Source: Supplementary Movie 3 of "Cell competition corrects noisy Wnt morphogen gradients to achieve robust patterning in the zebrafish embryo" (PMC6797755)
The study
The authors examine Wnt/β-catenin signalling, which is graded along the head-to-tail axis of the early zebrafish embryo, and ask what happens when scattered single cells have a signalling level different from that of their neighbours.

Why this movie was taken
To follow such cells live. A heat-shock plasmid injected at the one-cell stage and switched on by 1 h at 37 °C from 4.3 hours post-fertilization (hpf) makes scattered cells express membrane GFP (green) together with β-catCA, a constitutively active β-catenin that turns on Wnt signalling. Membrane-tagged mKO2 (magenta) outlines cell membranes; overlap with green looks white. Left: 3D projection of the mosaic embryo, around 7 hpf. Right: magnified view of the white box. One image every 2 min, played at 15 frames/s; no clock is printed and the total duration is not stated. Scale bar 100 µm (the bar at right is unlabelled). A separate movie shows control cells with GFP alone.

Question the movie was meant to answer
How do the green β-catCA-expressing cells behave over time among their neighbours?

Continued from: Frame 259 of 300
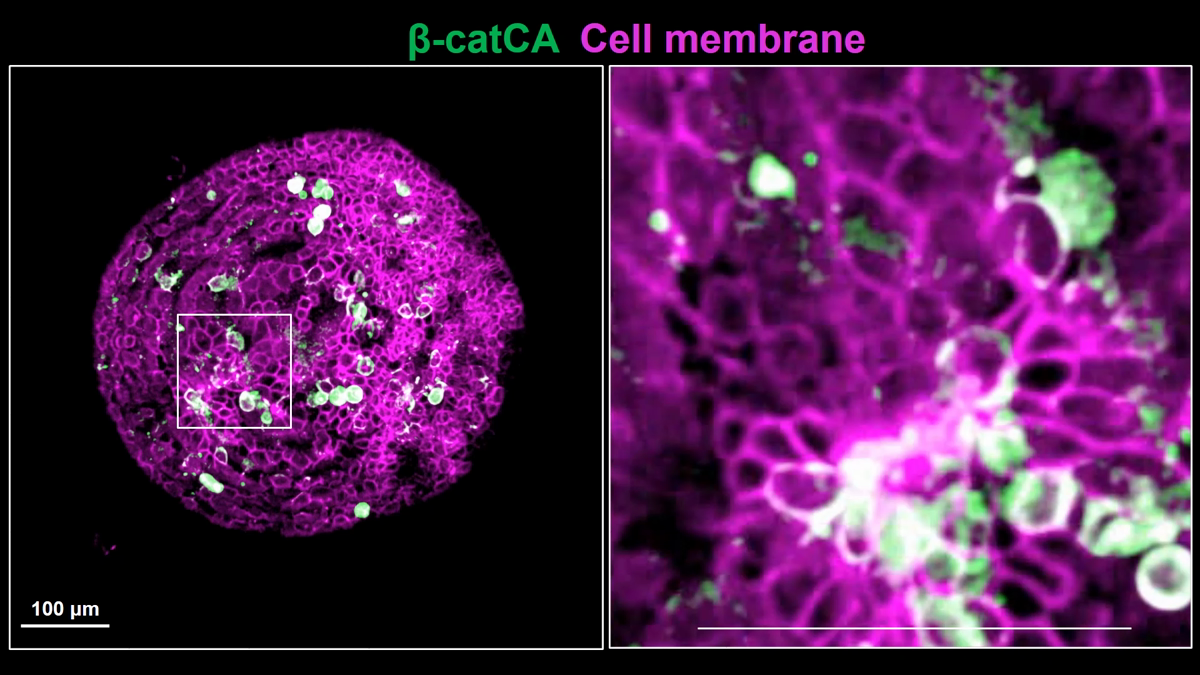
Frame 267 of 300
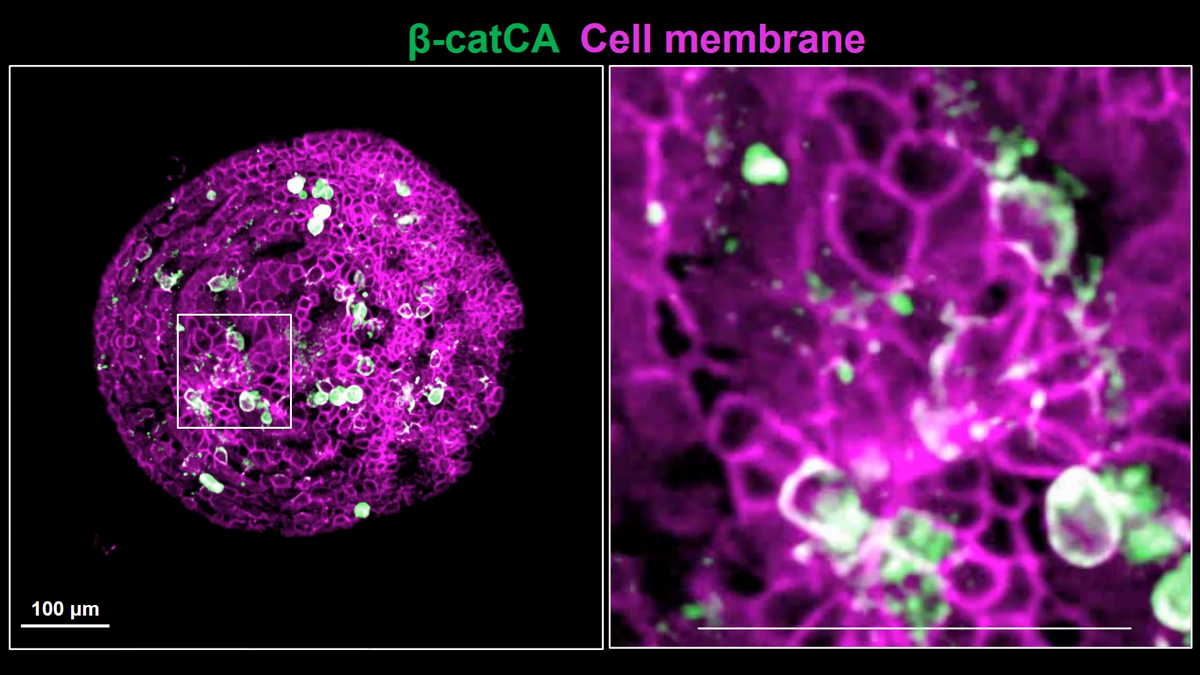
The contraction is easing, and the β-catCA material caught in it is thinning into scraps. The bright band shrinks to a few mKO2-rich pieces over a hazy focus, and the lumpy bodies on its lower side mostly separate or fade. Neighbours below look more polygonal, which fits falling actomyosin tension, but short spokes remain. Clearance, drift or squeezing out of view could each remove the pieces, and expulsion is still not resolved.

The GFP-marked rim beside the focus first widens into a ring, then breaks into separate arcs in the last few frames, while fine particles scatter nearby. This favours membrane draped over a neighbour, or a cell coming apart, over the healthy re-expansion I suggested. The upper granular ball shrinks steadily against its rimmed compartment, whose rim turns GFP-rich and ragged; uptake or simple dispersal would both fit.

The oval expressor keeps a smooth rim, and the left-flank ring persists with granules against it, so loss remains selective.

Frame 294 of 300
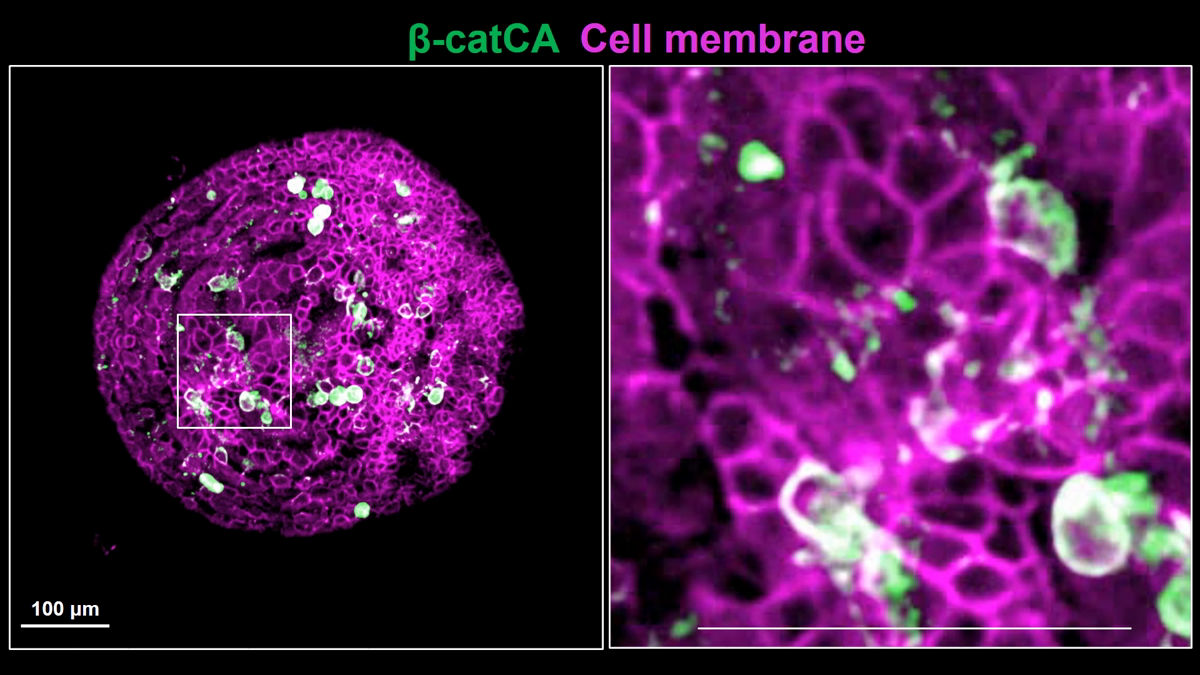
The β-catCA group ends this recording partly broken up, with a few expressors still whole. All the change falls in the first few frames; the magnified view then holds still, which is a paused movie and not a settled tissue. Before the pause, the hazy mKO2 focus weakens and neighbours below it look polygonal, so tension has probably eased further. The GFP-marked arcs beside it separate into beads and short pieces, which supports a cell coming apart over membrane draped on a neighbour. Granular lumps beside the left-flank ring diminish, by clearance, drift or a depth shift. The oval expressor keeps its continuous rim, and the upper compartment's rim, which I called ragged, looks smoother as its granules dwindle.

Overall, expressors repeatedly fragment while most neighbours keep their contacts, consistent with selective elimination, probably by apoptosis. Expulsion was never resolved, and blaming Wnt mismatch rather than heat shock or GFP needs the control movie.

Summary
Wnt/β-catenin activity normally changes gradually between neighbouring cells; β-catCA was expressed to make scattered cells abruptly mismatched. The magnified view replays the whole-embryo sequence about 135 frames later, so frames 138–271 repeat frames 1–137 in detail. Each 2-min image is shown for two frames, so each pass covers only about 2¼ h.

From about 7 hpf, expressors diverge cell by cell. By frame 38 one becomes lobed amid fine GFP-positive debris, while its round neighbour loses GFP at the rim yet persists; by frame 76 the uppermost boxed cell is granular and debris waxes and wanes. The replay shows lobing, hollows and granular halos more clearly (143–181), while two round expressors hold a diameter of 20–24 µm and keep remodelling their processes (191–220). Tissue then gathers into a rosette (88, replayed at 222–234) and relaxes (247). A second contraction (by 126, replayed at 249–259) crowds expressors into bright masses that break into pieces and thin out (267–271). Unlabelled neighbours mostly keep or regain polygonal contacts, and several expressors remain whole.

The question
Several β-catCA cells lobe, turn granular and fragment among largely intact neighbours, which is consistent with selective elimination by apoptosis. Frames 38, 126, 143–181 and 259–271 show this best. Loss is asynchronous and incomplete: the oval expressor, probably the same round cell that lost rim GFP early, and the three-cell row in the whole embryo persist.

The movie answers how the cells behave partly. Fragmentation is visible, but death has no marker, debris clearance cannot be separated from drift, expulsion is unresolved, and several of my death calls were reversed when a rim reappeared. In the separate GFP-alone movie, followed for about 1.7 h, the magnified bright expressors stay angular and whole and no rosette forms, which argues against heat shock or GFP as the cause. That is one embryo each, and neither movie shows that Wnt mismatch, as opposed to high β-catenin itself, is responsible; that needs Wnt and caspase reporters.

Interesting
1. Tissue gathers twice, about 26 min apart, with spokes meeting partly at mKO2-rich foci beside the expressors (88 and 112–116; 222 and 249–251). Each onset takes one 2-min image and draws in tissue about 100 µm away by 3–5 µm. Around laser-killed cells in zebrafish gastrula epithelium, neighbours assemble an actomyosin ring within about 2 min (PMC5665469), so pulsed tension around lost cells is plausible. The contraction is certain; its cause, including an unseen surface gap, is a guess. Image myosin in three dimensions, inhibit it or cut spokes.

2. Some grouped expressors persist, notably the three-cell row (to frame 137, when the whole-embryo view stops). Like neighbours may reduce mismatch, or dose or position may protect them. Persistence is fairly certain within this recording; the reason is not. Compare single cells with patches, measuring a Wnt reporter and β-catCA level.

3. Expressors extend and retract beaded processes (191–220), and one thread meets a free bead. Debris may therefore include protrusion remnants as well as dying cells. I am moderately confident about the protrusions, less about their shedding. Combine fast volumetric imaging with caspase and phagosome reporters.

